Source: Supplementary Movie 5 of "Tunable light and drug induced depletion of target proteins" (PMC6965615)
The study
The authors build tools in which light or a drug brings a recombinant E3 ubiquitin ligase domain together with a binder (such as a nanobody) on a chosen protein, and test them in cultured cells and in C. elegans. In the drug version, called DiPD, rapamycin joins an FRB-tagged ligase domain to an FKBP-tagged binder.

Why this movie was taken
To test the drug version on lamin A (LMNA), a nuclear protein with a reported half-life of about 4 days. Live mouse embryonic fibroblasts stably expressing GFP-LMNA (green) were imaged by spinning disc confocal microscopy after adding 250 nM rapamycin. Two kinds of cell are mixed in the same field: cells carrying the DiPD system, which also express DsRed (red), and cells without it (no red), which serve as controls. Single panel. The printed clock runs from 00:00 to 08:30, read as hours:minutes, which fits about one image every 30 min. No scale bar is visible.

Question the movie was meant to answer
How does the GFP-LMNA signal behave over time after rapamycin in cells with and without the DiPD system?

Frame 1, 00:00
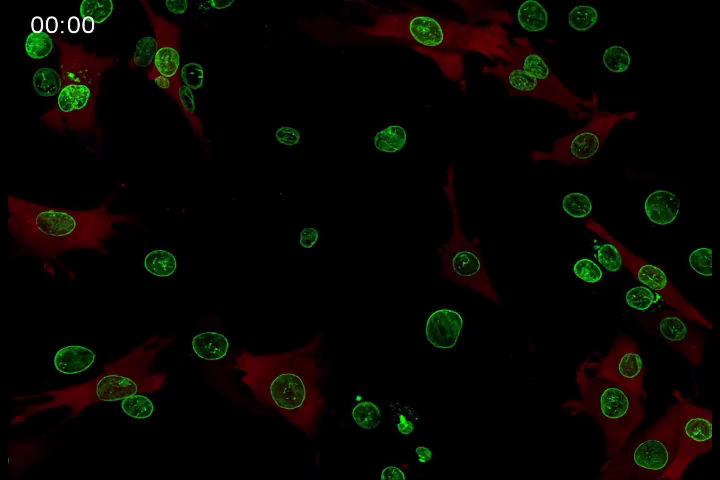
These fibroblasts build a nuclear lamina, a meshwork of lamin filaments beneath the inner nuclear membrane that supports the nucleus and anchors chromatin. GFP-LMNA has joined it, tracing a sharp rim around each nucleus, with fainter signal inside from a nucleoplasmic pool and brighter streaks and spots that are probably membrane folds or lamin clusters. Lamin A normally turns over over days, so natural decay alone should remove little in 8.5 hours.

In DsRed-marked cells, rapamycin should bridge the FRB-ligase and the FKBP-binder, which probably grips the GFP tag. The ligase could then ubiquitinate GFP-LMNA and send it to the proteasome. The test is whether this can dismantle a long-lived, polymerized protein. Unmarked neighbours receive the same drug, so they control for mTOR inhibition by rapamycin and for bleaching.

At the start, DsRed-positive nuclei have intact rims and are about as bright as unmarked ones. The DiPD components have therefore not obviously depleted lamin A beforehand, arguing against strong drug-independent activity. One DsRed-positive cell has a lobed nucleus carrying roughly twice the GFP-LMNA of most marked nuclei, with clumps outside it. Several unmarked nuclei have similar clumps, and two small, compact ones lie close together near the bottom, most likely new daughters still rebuilding their laminas. The clumps are therefore not a DiPD effect, and the lobed nucleus may also have divided recently, though overexpression remains possible.

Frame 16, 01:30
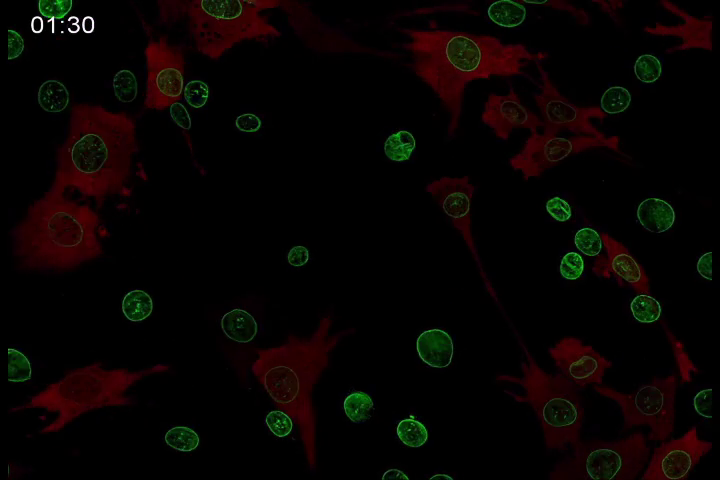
The DsRed-marked fibroblasts are now removing GFP-LMNA far faster than its reported half-life of about 4 days allows, and much of the loss comes in the first 90 minutes. The earliest responder, at lower left, has faded to about a third within 30 minutes and has almost no rim by 01:00. The cell above it falls to about 15% by 01:30, keeping only a thin rim, and the three clustered cells at upper right have also dimmed. Unmarked neighbours keep about 87% (median) in the same drug, so bleaching or rapamycin alone cannot explain the loss. Those controls dim mainly in one step, between 00:30 and 01:00, and more inside than at the rim, so a focus shift may exaggerate interior loss in every cell then. The contrast fits ligase recruitment and proteasomal destruction, though the movie does not show ubiquitin. Loss from the rim means even assembled lamin is accessible, either directly or as subunits leave the filaments.

The rate varies between cells, probably with DiPD dose. The overloaded lobed nucleus dims mainly after 00:30 while rounding and enlarging by about half. Its total signal, not just its density, falls to under a third, so dilution cannot account for it. Its outside clumps shrink, but so do clumps in unmarked cells, so that change is not clearly DiPD-specific. Marked cells remain spread and motile.

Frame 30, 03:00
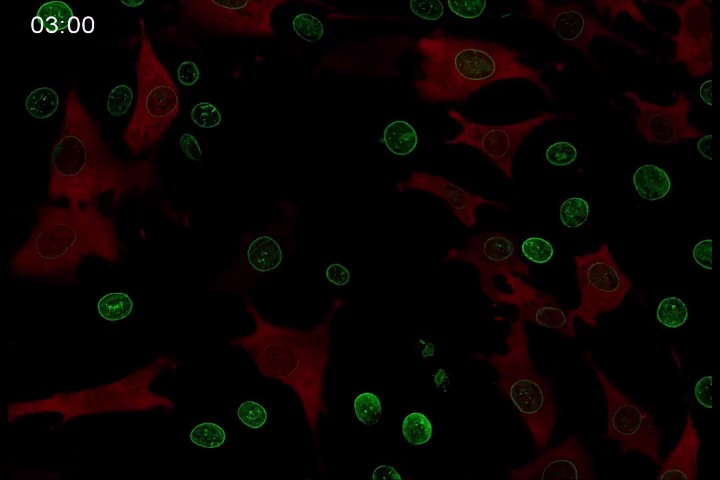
The DiPD fibroblasts keep losing GFP-LMNA, but many have passed from fast loss into a slower phase dominated by the rim. The earliest cell has no clear rim, the cell to its right keeps only a trace, and the upper cell of the left-hand pair has dimmed markedly. By contrast, a cell to the right of the new mitotic pair, which lost over half its rim signal by 01:30, loses only about a sixth of the remainder by 03:00. Its interior falls proportionally further. Many nuclei now show a thin rim around a dark interior, so the assembled rim probably clears more slowly than the nucleoplasmic pool. This fits other work finding peripheral lamin filaments immobile and nucleoplasmic lamin A/C mobile (PMC7939549).

Dose explains only part of the variation. A cell with very faint DsRed keeps about 60% of its lamin, not far below controls, but the strongly DsRed-positive cell at the top still has about a third, probably partly because it started with more. DsRed may also report ligase imperfectly. Depleted cells still crawl and the clustered trio disperses, their nuclei not collapsing, probably because B-type and any untagged A-type lamins remain.

Unmarked nuclei hold steady on average over this interval. Between 02:30 and 03:00, one large control nucleus gives way to two small, irregular GFP-LMNA masses, most likely daughter nuclei rebuilding their lamina after mitosis. Rapamycin has therefore not stopped this cell dividing.

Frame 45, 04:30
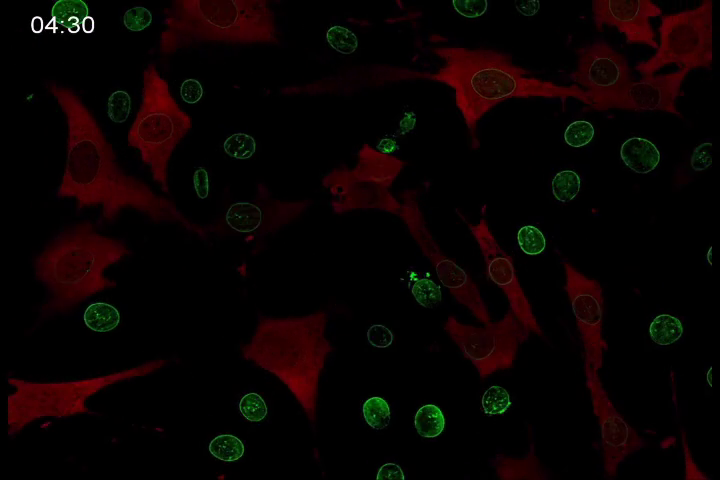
The DiPD fibroblasts continue to empty their laminas and no clear rim recovery appears, consistent with degradation matching or outpacing resupply. The early responder stays blank, while slower cells fade: the cell to the right of the first mitotic pair drops from a distinct, speckled rim to a faint, incomplete outline, mostly after 04:00, when part of its rim may also have left focus. The very weakly DsRed-positive cell falls by about half. One narrow central cell, however, keeps an almost unchanged rim from 03:00. The strongly marked cell at the top loses about half its interior signal but only a third of its rim, again suggesting that polymerized lamin is the slower pool.

A second unmarked cell divides. Its intact nucleus at 03:30 gives way to faint scraps at 04:00 and two irregular daughters at 04:30, as expected when mitotic phosphorylation disassembles lamins for reuse. This loss is reversible, unlike DiPD loss. At upper left a third control nucleus, intact at 04:00, is reduced to a scrap by 04:30, probably entering mitosis too. The first pair's daughters have rebuilt rims but retain cytoplasmic clumps, probably unincorporated lamin, which supports reading such clumps as a sign of recent division. Most other controls remain bright, though some have dimmed modestly.

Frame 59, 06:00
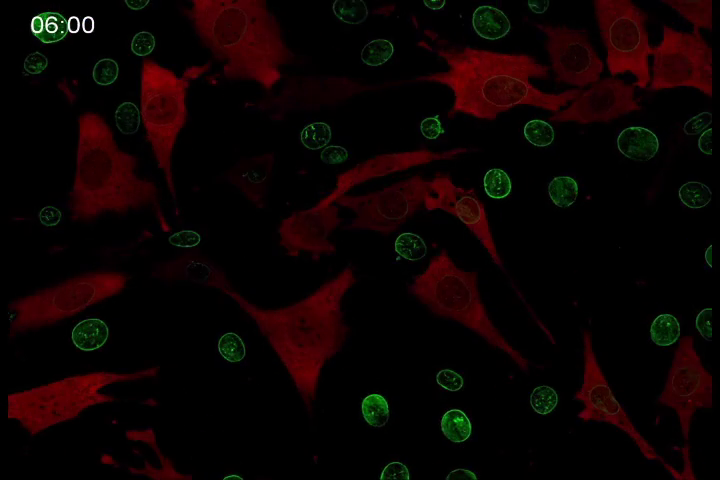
The DiPD fibroblasts wear away residual rim at different rates. The cell crawling beside the first mitotic pair's remaining clumpy daughter fades to a barely visible outline, while the strongly marked cell at the top still holds a thin rim at roughly half its 04:30 level. A narrow central cell barely changes, keeping a clear rim and even more interior signal at 06:00, perhaps because its nucleus is compact or in better focus, or because resupply matches degradation there. DsRed brightens in several marked cells, so they are not losing protein wholesale.

The weakly DsRed-positive cell probably divides. Its rim is gone by 05:00, leaving a faint rounded cell body. By 05:30 a small nucleus with a speckled rim and bright clumps has appeared, and by 06:00 two faintly marked cells carry small nuclei with patchy, very dim rims. Rapid loss of the parent's rim therefore reflects mitotic disassembly as well as any degradation. The daughters begin to rebuild, but their lamina is much fainter than that of unmarked daughters, consistent with DiPD having depleted the lamin available for reuse: the parent had already fallen to about a third of its starting level.

In the second unmarked pair, the daughters separate and rebuild rounder rims. The first pair's clumps nearly disappear as its nucleus expands, supporting their origin as leftover mitotic lamin, reabsorbed or degraded. At upper left, the control nucleus reduced to a scrap at 04:30 is replaced by two small daughters at 05:00, which then form rims, a third control division.

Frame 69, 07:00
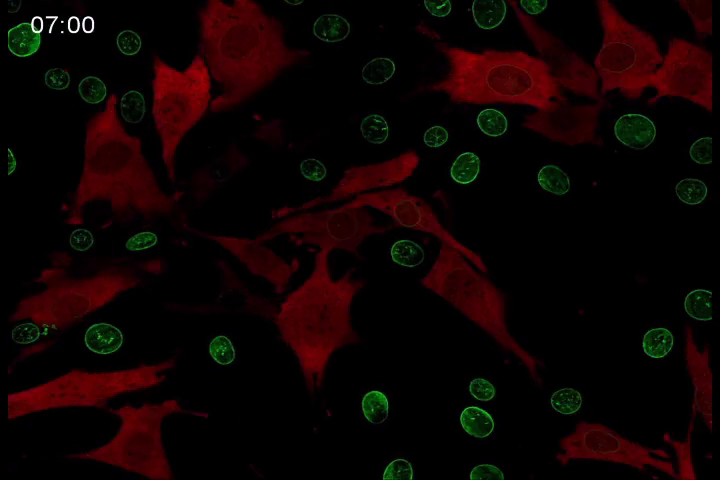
The DiPD fibroblasts are clearing their last lamin reserves. The central cell that still had a speckled nuclear interior loses those foci within the hour and keeps only a thin rim, as does the lower-right cell whose creased nucleus has smoothed. Folds or internal clusters are therefore not permanently protected, though nuclear rounding could also make a fold disappear. The strongly marked top cell's rim persists but is fainter, so even this slow pool is yielding.

The most telling contrast is in the two weakly DsRed-positive daughters: the patchy rims they had begun to form dwindle to a few traces instead of filling in. Probably the ligase keeps removing lamin during or after reassembly, on top of a supply already depleted before mitosis, though focus may contribute in such dim nuclei.

Most unmarked nuclei keep bright rims. The small control nucleus in the centre, a daughter of the second unmarked division, loses its attached GFP-LMNA protrusions and rounds up without losing its lamina, the opposite course to the marked daughters. Marked cells still spread and crawl, showing no obvious acute toxicity.

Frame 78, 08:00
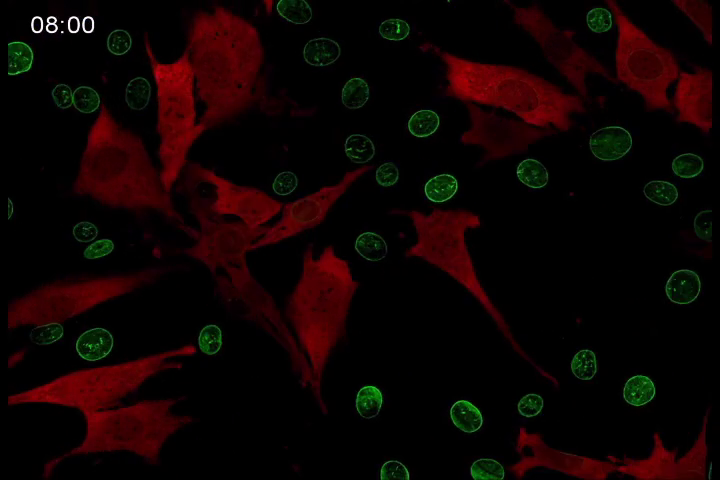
The DiPD fibroblasts are near the end of clearance: little GFP-LMNA remains, and even the slow rim pool is running out. The strongly marked top cell and its neighbour to the right now show only faint outlines and the lower-right cell's rim is almost undetectable. The small central cell keeps the clearest remaining rim, only slightly dimmer, as it crawls away. The top cell's decline up to 07:30 is roughly exponential, with a half-time near 1.7 hours, as expected if each interval removes a share of a shrinking pool. Unmarked nuclei hold steady on average over this hour, so bleaching cannot account for these last losses, though focus may affect single cells.

Several depleted nuclei still appear as smooth ovals darker than the DsRed-filled cytoplasm. DsRed is a bulky tetramer, so this suggests the envelope remains a barrier without most GFP-LMNA. The cells also stay motile: one central cell retracts its upper end into a broad front while keeping a long tail.

At lower left, the control nucleus's last outside clumps disappear while its rim persists, supporting clearance or reuse of unincorporated lamin without DiPD.

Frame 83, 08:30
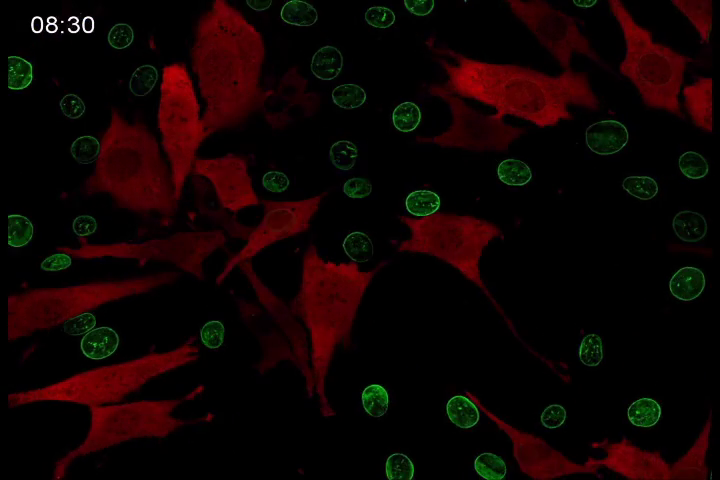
The DiPD fibroblasts have reached a low plateau: their nuclei show almost no GFP-LMNA, and the change in this half hour is small. The small central cell still carries a faint rim, as do the cells at the top right, so clearance is near-complete rather than absolute. No marked nucleus recovers, so degradation still outpaces new synthesis. A 4-day half-life would leave about 94% of the existing protein after 8.5 hours, and unmarked nuclei in the same drug do keep their rims, though some are dim.

Lamin-depleted cells still remodel their shape. One in the central-left cluster stretches a long process leftward, another at the upper left pulls in its thin upper extensions, and one at lower right extends a fine process. Their cytoskeleton and adhesions therefore still work over this period, although subtler nuclear weakness would not show here. Two touching control nuclei at upper left also separate with rims intact.

The contrast supports targeted degradation, but proving proteasomal destruction would need a proteasome inhibitor or ubiquitin assay, and a no-rapamycin control would establish drug dependence.

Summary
Fibroblasts assemble lamin A into a filament meshwork beneath the inner nuclear membrane. In DsRed-marked cells, rapamycin should join the ligase domain to a binder that probably grips GFP-LMNA, leading to its ubiquitination and proteasomal destruction. At 00:00, marked and unmarked nuclei are about equally bright. The fastest marked cell falls to about a third within 30 minutes and has almost no rim by 01:00. Others lose half or more by 01:30, then many enter a slower phase with a thin rim around a dark interior, so assembled lamin probably clears more slowly than the nucleoplasmic pool. Slower cells lose their rims between 04:30 and 08:00, one narrow cell holding nearly steady from about 02:30 to 06:30, and by 08:30 only faint outlines remain. Unmarked nuclei keep distinct rims: tracked ones retain about 80% at 03:00 and on average do not decline from 06:00. Three unmarked cells divide, at about 03:00, 04:00–04:30 and 04:30–05:00, and daughters rebuild laminas. Depleted cells keep crawling and changing shape, so losing most GFP-LMNA causes no obvious acute collapse.

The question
After rapamycin, GFP-LMNA falls to near background in DiPD cells within hours, at cell-specific rates, but persists in neighbouring cells without the system. The movie answers this clearly: compare 00:00, where both groups have rims, with 03:00, 06:00 and 08:30. Shared drug and illumination mean that rapamycin alone, bleaching or 4-day turnover cannot explain the difference, and DsRed that stays and even brightens argues against general protein loss. The mechanism is only partly tested. Without a no-rapamycin control, drug dependence is inferred from the timing; ubiquitin and proteasome activity are not shown, and GFP loss does not by itself prove that the whole lamin protein is gone.

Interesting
First, the rim outlasts interior signal in several DiPD cells: one cell at lower right still has about a fifth of its starting rim signal at 04:00 but under a tenth of its interior signal, after an early fast phase. Peripheral lamin filaments are known to be far less mobile than nucleoplasmic lamin A/C (PMC7939549), so the ligase may mainly destroy subunits as they leave filaments. I am moderately confident: the top cell differs, its rim and interior both falling to about a fifth by 04:30, and focus affects interiors. Photobleaching recovery and fitted decay rates for each pool, using z-stacks, would test this.

Second, the weakly marked cell probably divides around 05:00–05:30. Its daughters form only patchy rims that nearly vanish by 07:00, while unmarked daughters rebuild theirs. Mitotic disassembly may expose lamin to the ligase, or DiPD may simply have left too little to reuse. Confidence is low, from one dim cell. Synchronised cells with a DNA marker, compared with arrested cells, could test it.

Third, the marked lobed nucleus at upper left enlarges by about half and becomes a smooth oval by 02:00 as its lamin falls. Removing excess lamin may relax nuclear shape, but recovery after division could do the same, as an unmarked daughter nucleus also rounds up by 07:00. Confidence is low. Tracking many lobed nuclei with and without DiPD, using a lamin-independent envelope marker, would separate these.

